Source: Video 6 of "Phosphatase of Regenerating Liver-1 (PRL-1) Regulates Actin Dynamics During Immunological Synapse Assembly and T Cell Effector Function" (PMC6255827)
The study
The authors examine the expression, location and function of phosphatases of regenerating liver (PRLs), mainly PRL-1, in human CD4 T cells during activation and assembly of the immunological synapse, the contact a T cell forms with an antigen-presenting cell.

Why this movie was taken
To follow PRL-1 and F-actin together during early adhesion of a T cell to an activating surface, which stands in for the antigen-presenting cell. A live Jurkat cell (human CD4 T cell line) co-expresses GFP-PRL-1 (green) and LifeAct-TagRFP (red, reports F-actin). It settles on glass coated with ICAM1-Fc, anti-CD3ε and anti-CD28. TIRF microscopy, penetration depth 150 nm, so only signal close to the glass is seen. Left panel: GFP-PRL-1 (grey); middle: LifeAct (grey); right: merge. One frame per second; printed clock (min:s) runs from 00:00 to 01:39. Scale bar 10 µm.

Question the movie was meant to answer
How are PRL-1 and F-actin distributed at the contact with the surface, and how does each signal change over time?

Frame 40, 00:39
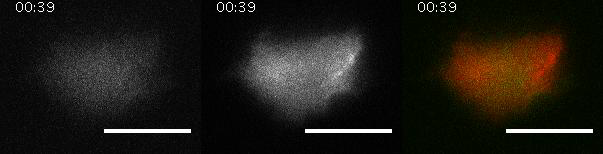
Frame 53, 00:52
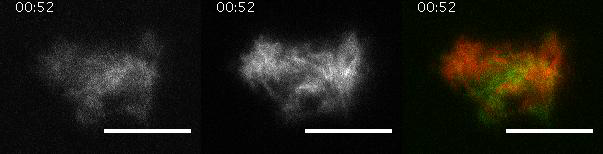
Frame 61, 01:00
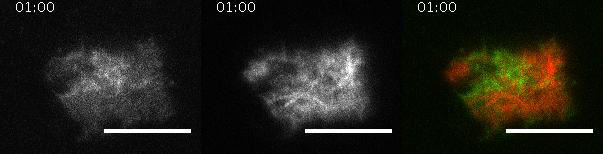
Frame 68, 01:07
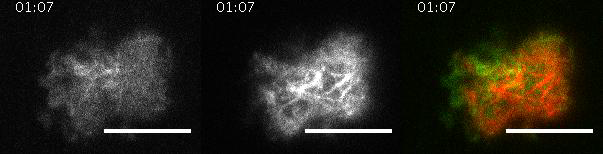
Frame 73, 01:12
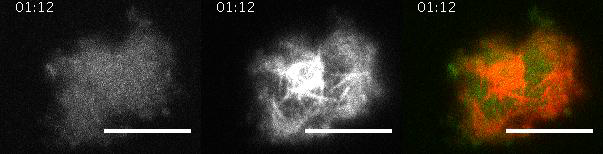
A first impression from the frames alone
A PRL-1 patch marks the place where the actin platform later erupts, and PRL-1 foci disappear as it fills. Seen: PRL-1 gathers in this central area from 00:45, peaks near 00:53–00:55, and breaks into strands and foci by 01:02–01:07. F-actin then builds its densest patch in largely the same area at 01:07–01:12, while the PRL-1 foci vanish and PRL-1 becomes even. Known: PRL-1 associates with endosomes and plasma membrane, and endosomes can carry it to the synapse. Inference: a cluster of PRL-1 membrane carriers could nucleate actin on arrival or fusion, actin could flatten PRL-1-rich folds, or actin could push carriers out of the TIRF layer. The order, PRL-1 first and actin roughly 15–20 s later, is a concrete hypothesis linking the two signals beyond simple co-distribution.

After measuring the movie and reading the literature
PRL-1 brightens before actin: already in the paper
In one T cell settling on an activating surface, the phosphatase PRL-1 brightens at the centre of the contact about 11 seconds before actin does, as the authors already plotted for this same cell, and the match in position is not clearly better than two central patches would give.

As a T cell settles on an activating surface, its membrane touches in patches, actin assembles and spreads the contact, and actin then clears to the rim. The reader noticed PRL-1 gathering at the centre before an actin platform forms there, and PRL-1 foci vanishing as it fills.

The claim about place fails its test. The patch covers 65% of the platform, but equally central random masks cover 52% (p=0.22), and PRL-1 was already brightest there at 20-40 s. Local PRL-1 gain barely predicts local actin gain (rho 0.18). This is one cell, so 'marks the place' cannot be kept.

The order is real in this one cell. PRL-1 is highest at frame 62 (01:01) and actin at frame 73 (01:12); PRL-1 leads in 7 of 7 boxes. The peak lag is about 11 s, shorter than the reader's 15-20 s. Centre actin dips in 6 of 7 boxes while PRL-1 rises, so simple approach to the glass does not explain it. The foci do fade, first inside the filling platform (52% inside at frames 69-70, 2% at 73-74), though PRL-1 keeps 0.69-0.87 of its peak.

Only Video 7 also has actin. There central PRL-1 leads in 5 of 6 centre sizes and trails in the largest: weak support. In Video 5, one cell, CD3zeta makes the same kind of central strands and matches PRL-1 without delay, so PRL-1 is not unique, though CD3zeta is not neutral.

I favour folded central membrane entering the TIRF layer, then flattened and spread by actin (about 55%). That is inference: no membrane dye, depth measure, fusion reporter or inactive PRL-1 is available here. An upstream role for PRL-1 remains possible. Carrier fusion fits less well, given strand shapes and later work on diffusible PRL-1 pools.

The source paper already reports the main point. Figure 5A boxes this patch, plots both traces and marks 10 s between maxima; the text says PRL-1 enrichment preceded actin polymerization, one representative of 5 cells, and suggests causation. What is left is a fine-scale lead of PRL-1 strands over actin strands of about 2-4 s, above spatial nulls in Video 6. In Video 7 it appears only early and in small centres, in windows chosen afterwards, and late sharpening of actin could produce it. Low interest.

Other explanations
(1) PRL-1 acts upstream and helps trigger actin (the authors' suggestion), about 22%. For: order; fine actin texture in the centre best matches PRL-1 texture 2-4 s earlier (r 0.39 against 0.25 at lag 0), above all 58 spatial-shift nulls (maximum 0.126); the paper's inhibitor and overexpression data. Against: overlap and per-tile tests do not exceed chance or are weak; order is not cause; no catalytically inactive mutant in these movies. (2) Endosomal carriers arrive or fuse, about 8%. For: PRL-1 lies on CD3zeta vesicles. Against: shapes are strands; the paper puts pericentriolar delivery later; later work finds plasma-membrane PRL-1 not sustained by recycling endosomes. No fusion reporter. (3) Actin pushes PRL-1 carriers out of the TIRF layer, about 10%. For: foci disappear first within the platform. Against: strand shapes; not separable from flattening here. I had first judged the last foci to lie mostly outside the platform; at frames 69-70 it is half inside (52%), so that objection is withdrawn. (4) Focus or display artefact, about 5%. Against: the channels change in opposite directions; saturation blunts the actin peak but does not make the order.

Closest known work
Nearest: PMC6255827 (source, opened): same cell, patch, order and lag; what it lacks is the chance test, the fading foci and the 2-4 s fine-scale lead. PMC7793866 (opened, passages): PRL-1 in Jurkat cells; membrane pool sustained by fast diffusible exchange, not recycling endosomes; not this sequence. PMC7177812 (opened, passages): PRL-3 inside the actin ring with partial F-actin overlap; no early order seen. PMC4361759 (opened, passages): T cells first touch by microvilli tips for about 1 min before spreading; membrane dye, no PRL-1. PMC12936205 (not opened; abstract opening only): actin waves move microclusters outward.

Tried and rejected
Patch-platform overlap against random and depth-matched masks: p=0.05-0.11 and 0.11-0.22, not beyond chance. Per-tile gain and peak time: weak. Fine-scale lag: Video 6 centre +2 to +4 s, but in its right-hand region +2 s early and +1 s or negative later, and no delay at the bottom. Video 7 whole cell: lag 0; centre of radius 20 px in frames 8-20 s: +4 s (r 0.51 against 0.33 at 0), radius 30: +2 s, radius 45: 0, and 0 to +1 s by 20-35 s. In Video 7 the panels align best with a 2-px shift that was not applied. Actin texture sharpens late, which can skew such a lag. The measure works on a visible case: clear peaks near zero lag in Video 5. Increment cross-correlation of centre traces: uninterpretable. Five topic searches besides the PRL-1/T cell one gave no separate report of this order.

